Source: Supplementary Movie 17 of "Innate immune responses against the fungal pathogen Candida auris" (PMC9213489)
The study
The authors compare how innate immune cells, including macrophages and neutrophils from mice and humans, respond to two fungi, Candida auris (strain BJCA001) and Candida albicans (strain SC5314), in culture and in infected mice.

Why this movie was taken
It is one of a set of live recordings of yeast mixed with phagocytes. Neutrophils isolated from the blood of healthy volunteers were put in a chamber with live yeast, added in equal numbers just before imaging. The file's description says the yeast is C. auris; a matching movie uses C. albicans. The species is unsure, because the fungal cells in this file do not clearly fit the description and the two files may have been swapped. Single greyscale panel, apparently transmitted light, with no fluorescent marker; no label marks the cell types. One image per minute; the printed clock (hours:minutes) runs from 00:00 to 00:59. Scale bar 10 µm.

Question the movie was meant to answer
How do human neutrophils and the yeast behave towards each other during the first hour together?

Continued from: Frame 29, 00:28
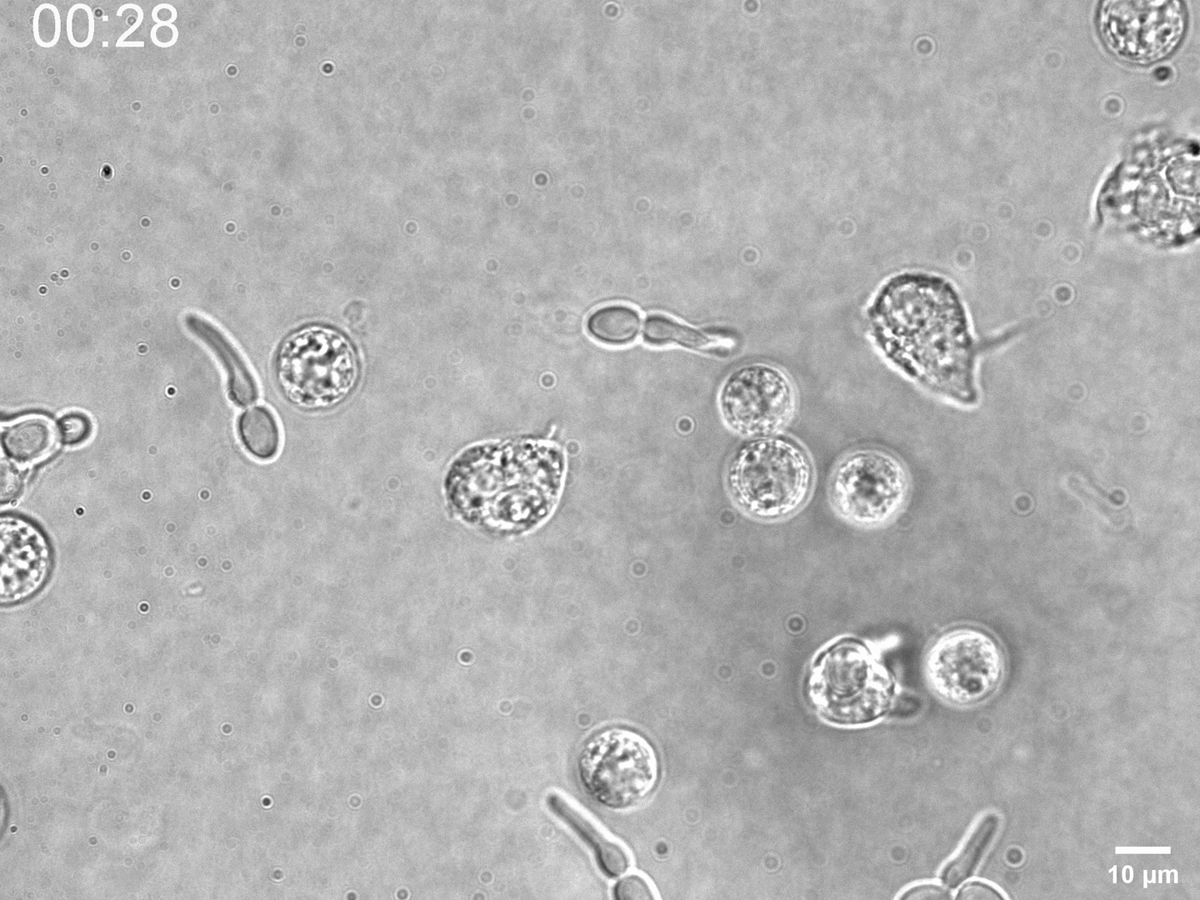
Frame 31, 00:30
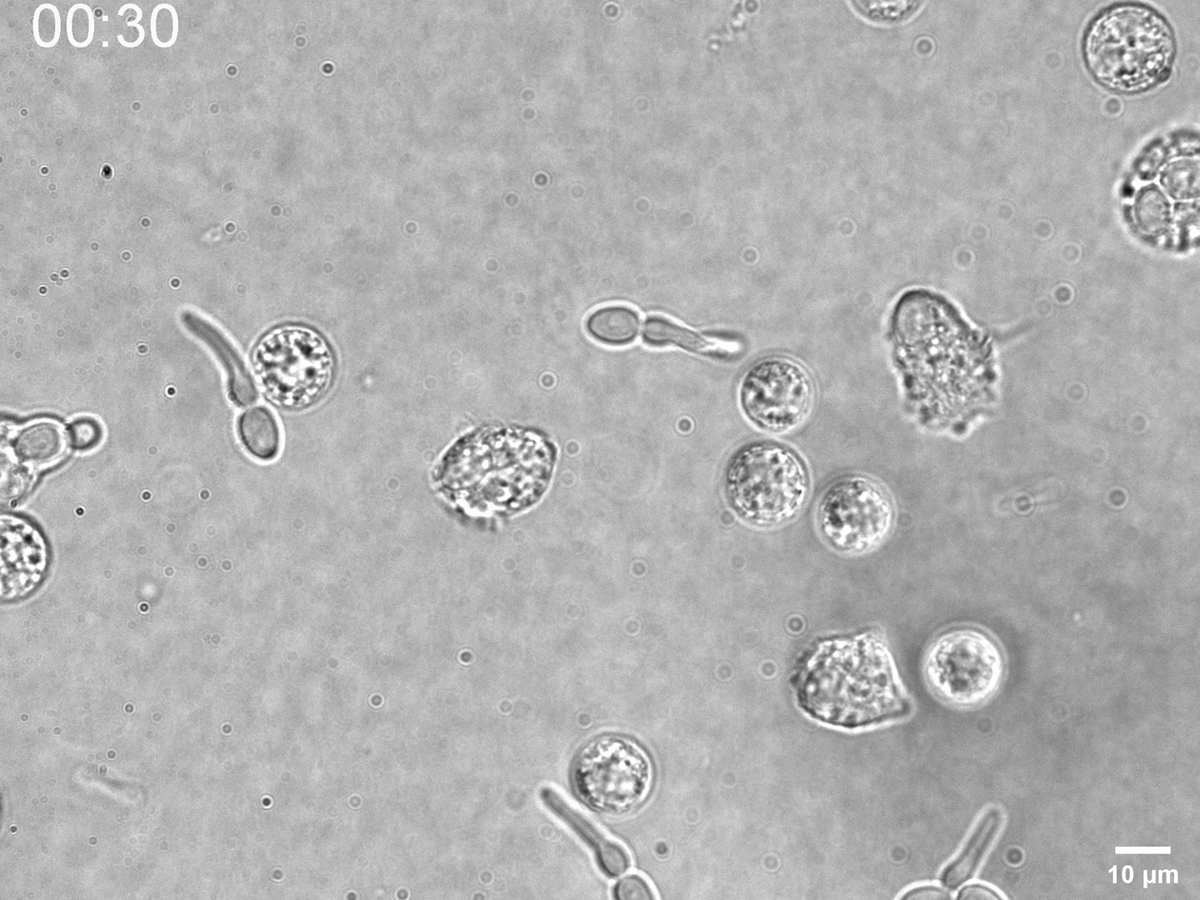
The neutrophil near the bottom has probably finished its branched meal one bud at a time. By 00:29 its granular body had stretched along the lower bud, while the upper bud still stuck out. By 00:30 that bud was covered too, and the cell had become a wedge about 22 µm wide, with corners where the buds had protruded. Its straight edge between them suggests membrane stretched taut over two rigid branches. Actin-driven advance along each bud would explain the sequence and why this took longer than covering a simple pair. Granules now hide the mother, so phagosome closure is unproven.

The right-side neutrophil now shows an oval outline at its upper end, probably the swallowed yeast, while its lower margin has become knobbly with ruffles or blebs. The right-edge cell has withdrawn its sheet and rounded up around several sharper outlines, favouring retained yeast, though vacuoles remain possible. The mid-field neutrophil has moved its fine projections to its lower side. The upper-left round neutrophil drifted back against yeast without a cup.

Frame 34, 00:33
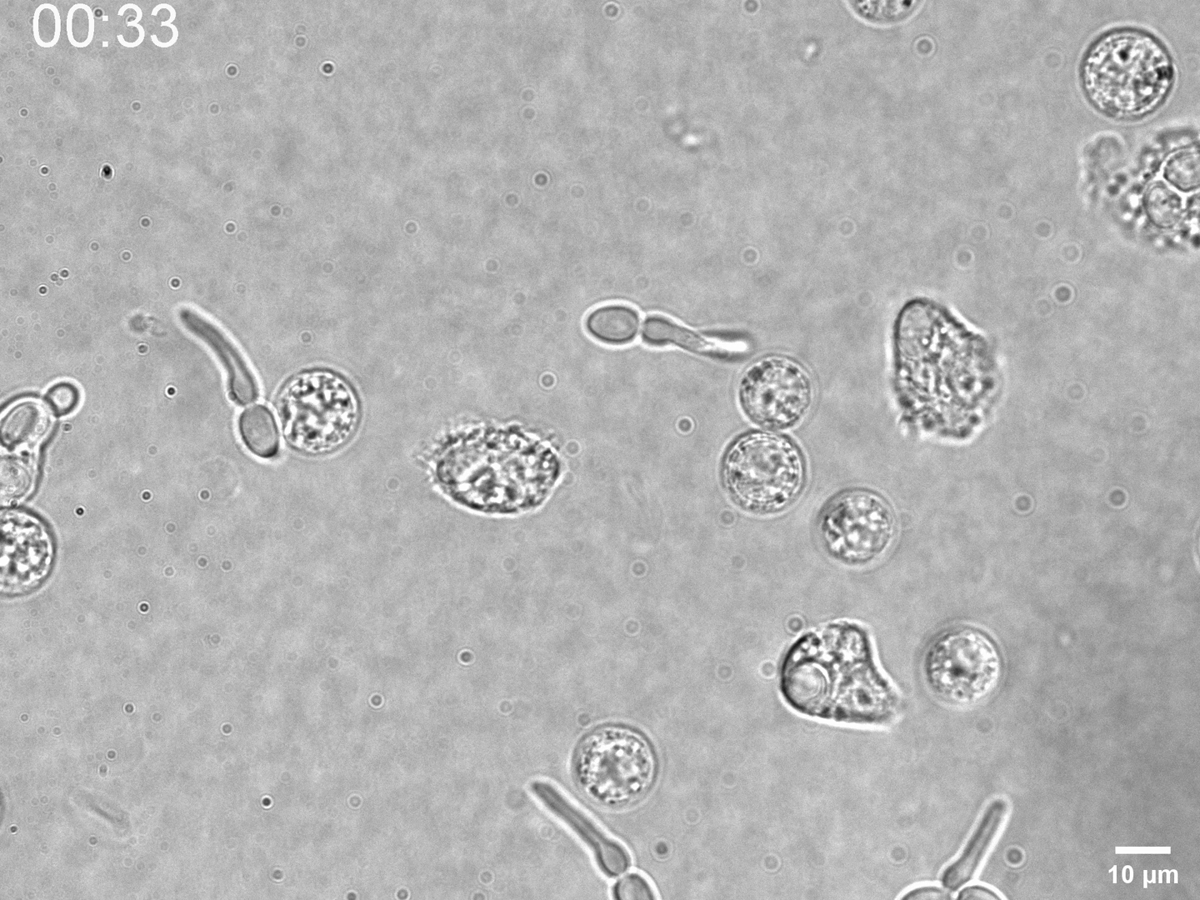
The neutrophil near the bottom has moved from covering its branched meal to settling around it. A rounded outline emerged at 00:31-00:32 and is sharp by 00:33, most likely the mother yeast pressed close beneath the membrane as granules shifted aside. The edge between its two corners has bowed inward, as expected if cortical tension pulls membrane between rigid buds. This strengthens the case for uptake, but does not prove a sealed phagosome.

The right-edge neutrophil stayed compact until 00:32, then within a minute its margin gave way to a patchy, granular fringe reaching about 10 µm outward. This could be a new ruffled sheet, but the scattered granules make blebbing or membrane damage a real possibility; its internal outlines persist.

The mid-field and right-side neutrophils keep ruffling but hardly travel, perhaps because bulky meals hinder crawling. The upper-left round neutrophil slid about 9 µm from bud to mother without forming a cup.

Uncaptured yeast are still growing, but not all in the same place. Two free buds near the bottom lengthened by about 2 µm each. The upper-left yeast's bud has almost stopped at about 20 µm, while a small dark thickening shows at the mother's opposite pole, perhaps a new site of polarised growth.

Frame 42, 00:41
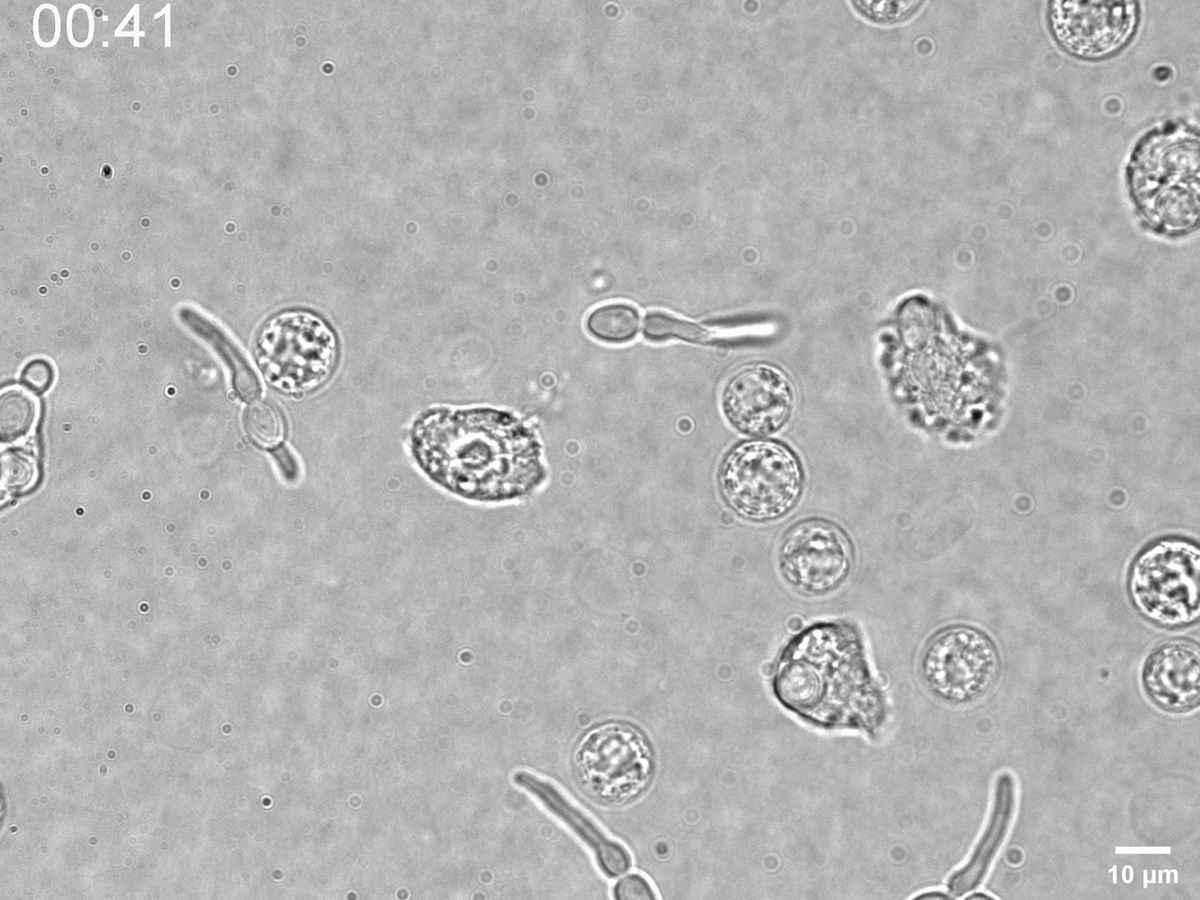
Free yeasts are now visibly filamenting while the captured ones do not break out. The two free buds near the bottom lengthened by about 3 and 5 µm in eight minutes, keeping a nearly constant width. The upper-left mother pushed out a new outgrowth from the pole opposite its first bud, visible as a nub by 00:35 and about 6 µm long by 00:41, while the first bud gained nothing. This yeast has therefore moved its growth from one tip to another. Tip-directed secretion along polarised actin would produce such growth, and it strengthens the case for *C. albicans*.

The right-edge neutrophil kept its granular fringe until 00:38, then was compact by 00:40 with its rounded outlines intact. Membrane rupture, considered earlier, is therefore unlikely; reversible ruffling or blebbing fits better. The right-side neutrophil has coarse, dark knobs along its margin, so blebbing or early injury is possible there. The mid-field neutrophil lost most ruffles, and a ringed outline became clear inside, perhaps swallowed yeast seen end-on. The bottom neutrophil stays around its meal, hardly travelling.

The upper-left round neutrophil slid about 11 µm from mother to bud without polarising.

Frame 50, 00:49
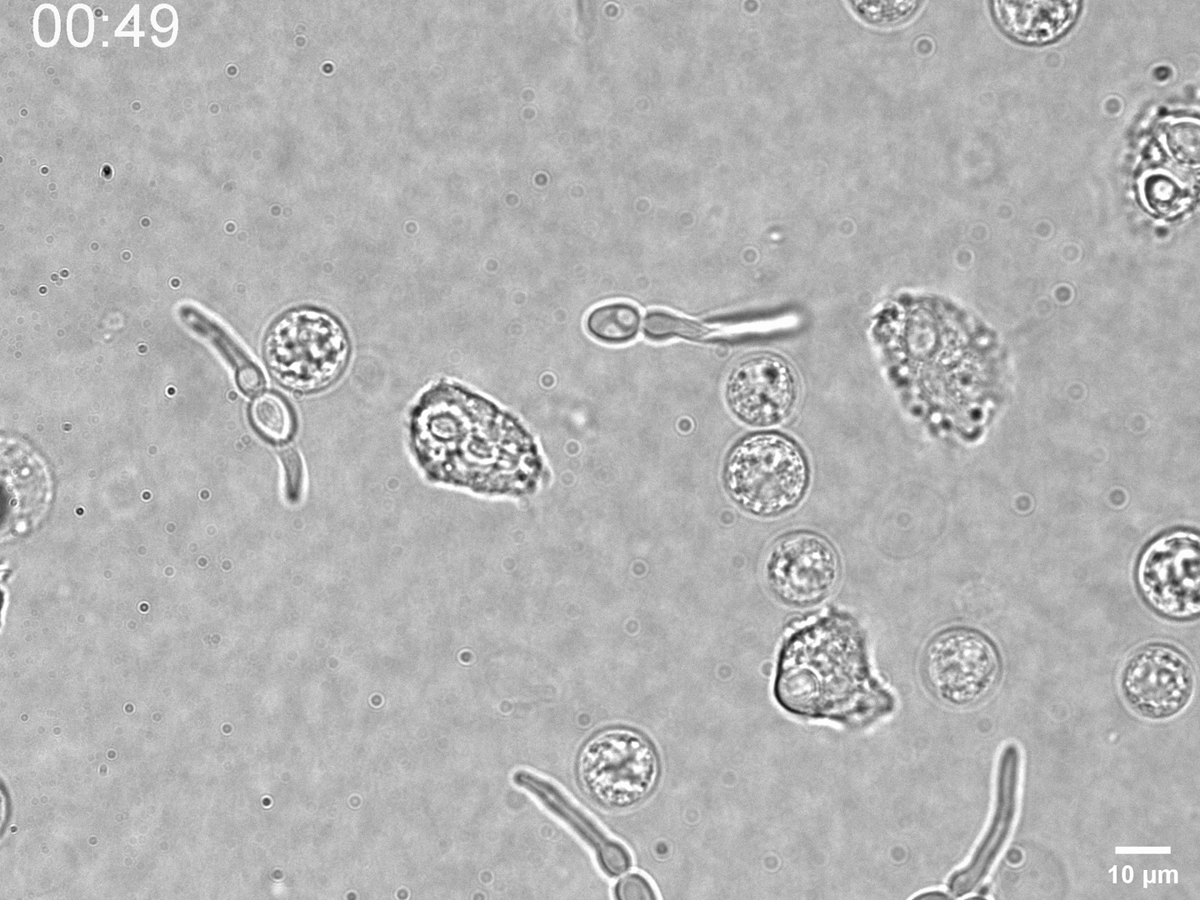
Outside the neutrophils, filament growth continues but is uneven. The lower-right filament advanced about 6 µm and the upper-left yeast's second outgrowth about 4 µm, while the bottom filament beside a round neutrophil barely changed. Polarised tip growth therefore persists in free yeast; the slow one may be pausing between growth phases.

No captured yeast in the fully visible cells has sprouted through its host, so uptake seems to contain the fungus so far, though killing cannot be read here. The mid-field neutrophil turned and now shows two ringed outlines, supporting multiple meals. The right-edge neutrophil re-formed its granular fringe by 00:44 around sharp outlines, another reversible cycle unless this fringe persists. The right-side neutrophil looks flatter and paler with dark marginal knobs, so spreading or gradual injury is possible.

At the left edge, the yeast-bearing cluster blurred at 00:46, as if lifting or turning, and by 00:47 a pale, sparsely granular round body occupied its place. By 00:49 a bright, sharp-edged object shows beside it. The neutrophil there may have let go, rounded up and swollen as its membrane failed, though another cell drifting in cannot be excluded.

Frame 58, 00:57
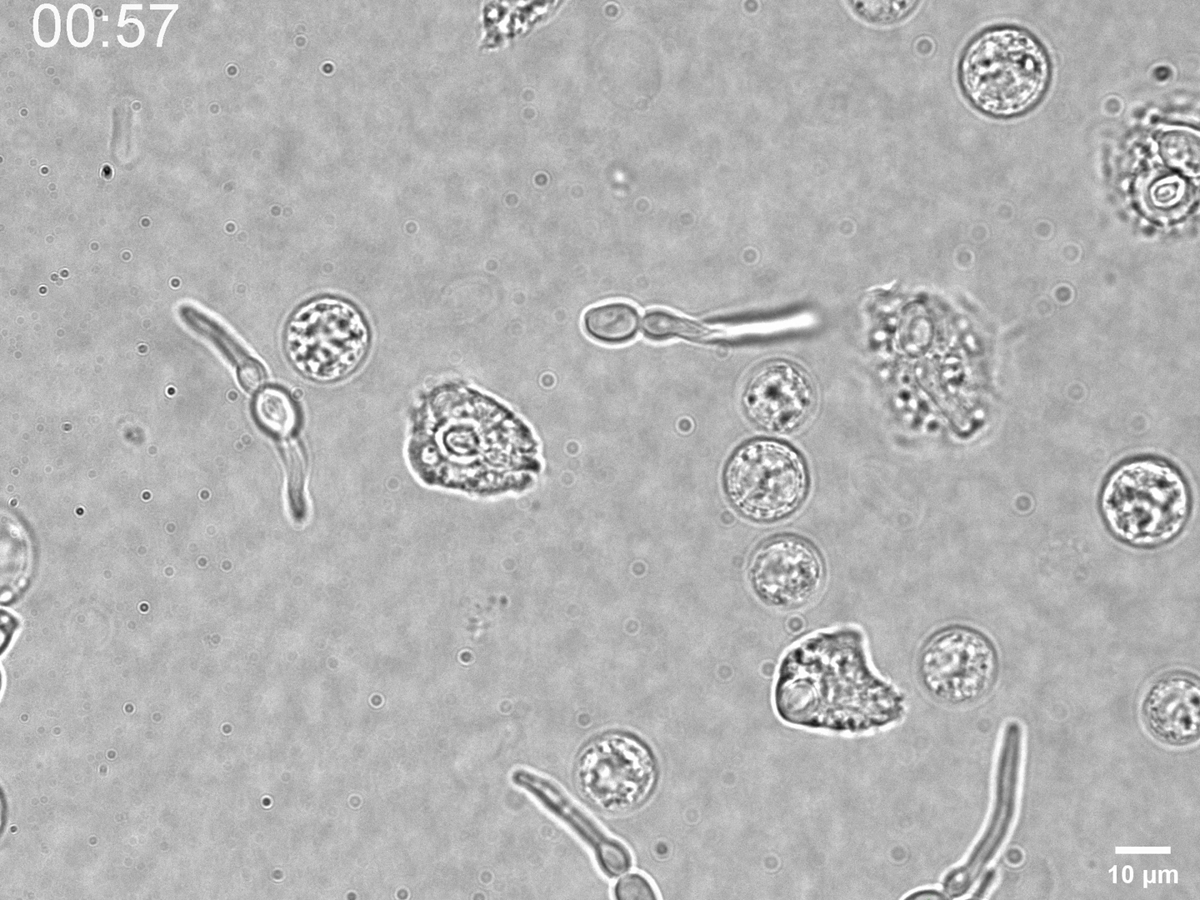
Growth at the free yeast tips remains selective: the upper-left yeast's second outgrowth and the lower-right filament each gained about 4 µm, while the first outgrowth of that same yeast and the bottom filament barely changed. Secretion and actin have probably been concentrated at the newer tip. Beside the lower-right filament, a second short outgrowth now stands clear of the neighbouring mother.

Three yeast-bearing sites now look less healthy. The right-side cell's margin turned jagged after 00:52, and by 00:57 it is pale and ragged, its contents grouped in clumps around a persisting yeast-like outline from which a long outline runs to the margin. Extreme spreading, membrane failure or early extracellular-trap release could explain this; without a DNA or viability dye they cannot be separated. The right-edge cell's fringe has now outlasted its previous episode, weakening the idea of a simple reversible cycle. At the left edge, the pale body spans at least 20 µm, against about 15 µm for the round cells, and bright-rimmed yeast stays against it. This favours a swollen, dying host over a passing cell, without proving it.

The mid-field and bottom neutrophils keep their meals and still reshape, and no filament visibly escapes them. Another ruffled neutrophil entered at the top, while round cells drift without forming cups.

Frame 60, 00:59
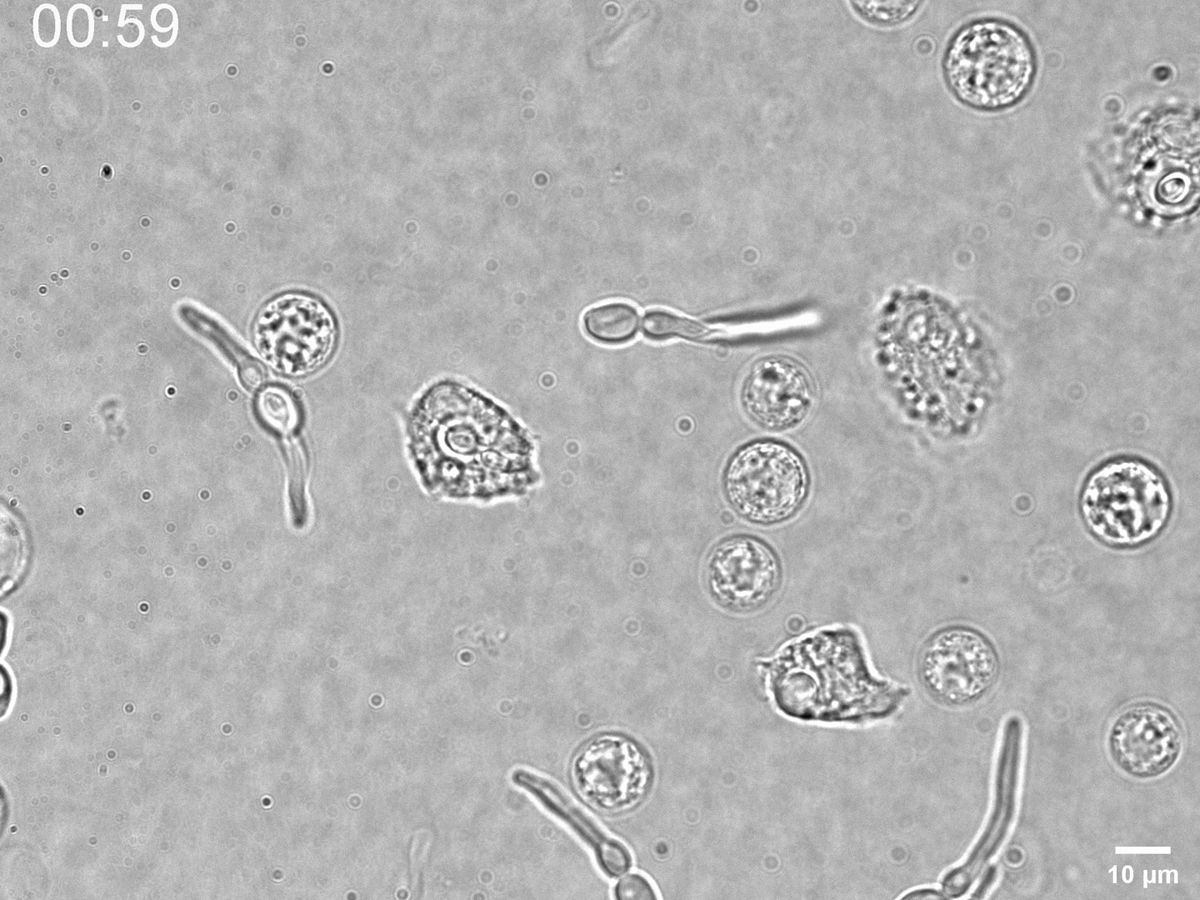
The ragged right-side neutrophil is still reshaping, which makes complete membrane failure or trap release less likely than at 00:57. It narrowed by 00:58, showing most clearly a tube-like outline running from the oval yeast to the cell's far end, then broadened by 00:59 into a pale oval edged with dark beads. The tube is probably the swallowed bud. At about 17 µm it is some 4 µm longer than the bud was on contact at 00:24, so it has probably elongated inside its host, though far less than free filaments; it has not visibly broken out. Active cortical contraction and re-spreading would fit, though passive collapse or blebbing in an injured cell remains possible.

The bottom neutrophil smoothed its margin, then put out fine projections within a minute, keeping its meal. The right-edge cell's fringe persists. The upper-left round neutrophil slid about 6 µm back against yeast without a cup. The lower-right filament and the upper-left second outgrowth each gained about 1 µm in two minutes, so their growth has not slowed.

Over the hour, polarised neutrophils captured yeast within minutes, whereas round ones did not respond and free yeast filamented. That favours *C. albicans*; killing remains unmeasured.

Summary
Polarised human neutrophils crawl on a protruding front, presumably actin-driven, while contraction draws in the rear; on gripping yeast they spread over it and then round up. Budding yeast and mostly round granular cells were present at 00:00. The first probable capture, at the left edge, came by 00:06, though a bud there later showed outside the host. One neutrophil from the bottom edge then made probably three captures (00:14, 00:19, 00:21). The right-side neutrophil approached a budding pair at 00:23, touched it at 00:24 and covered it by 00:26. Another took a branched yeast bud by bud, 00:27-00:30. Some contacts failed (upper left, 00:10-00:18). Round cells beside yeast formed no cups all hour. Free yeast elongated from about 00:08 into narrow filaments, the longest just over 30 µm by 00:59, as polarised secretion would produce. No captured yeast visibly broke through a host, but two yeast-bearing neutrophils developed beaded, ragged margins late on, and a third, at the left edge, may have swollen and died from 00:47. One early neutrophil without visible yeast blebbed persistently (00:11-00:19).

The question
The movie answers this partly. Polarised neutrophils find yeast, cover it within minutes and mostly retain it (00:18-00:23, 00:23-00:30), while uncaptured yeast keeps filamenting (00:30-00:59). Contact does not guarantee uptake: round granular cells touch yeast repeatedly without engulfing it (00:30, 00:59). The right-side neutrophil's approach suggests chemotaxis, but few encounters and failed contacts leave chance possible. Phagosome closure, oxidant attack and killing of either partner cannot be read without probes. The fungus behaves like *C. albicans*. In the matching human-neutrophil file, labelled *C. albicans*, narrower yeasts only bud and show no filament by 00:59. The mouse-neutrophil pair shows the same reversal, whereas *C. albicans* on Caco-2 cells (Supplementary Movie 2) forms long filaments. A swap of the files is therefore likely, although strain verification is needed. Elsewhere, at one hour about half of human neutrophils engaged *C. albicans* but only 15% engaged *C. auris* (PMC6106086), which fits the active uptake here.

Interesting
First, the round granular cells and the hunters behave as separate groups; no persistently round cell clearly converted, although a hunter can round up briefly (00:22). They could be unprimed or unattached neutrophils, or another leukocyte. I am confident of the behaviour, not the identity. CD16, CD66b and Siglec-8 staining, viability dye, and imaging with serum or a priming agent would test this.

Second, yeast growth moves between tips. Between 00:30 and 00:59 the lower-right filament gained about 17 µm at a fairly steady pace. The bottom one gained about 6 µm, nearly all before 00:41. The upper-left first outgrowth stopped at about 00:30-00:33, just as its mother started a second one that reached about 16 µm. That argues for an internal switch of growth site there; restraint by nearby round cells remains possible for the bottom filament. Confidence is moderate for the switch, low for its cause; labelled polarity or secretion markers, with and without leukocytes, would test it.

Third, capture seems to slow filament growth without always stopping it. In the right-side neutrophil the bud lengthened from about 13 to 17 µm between 00:24 and 00:58, while a free filament gained about 19 µm. In zebrafish, phagocytosis blocks hyphal growth (PMC12077120). The same host became ragged, and the left-edge host may have swollen. Fungal growth, candidalysin or trap release could injure them; confidence is low to moderate. Use fluorescent yeast, DNA and viability dyes, and filamentation- or candidalysin-deficient mutants.

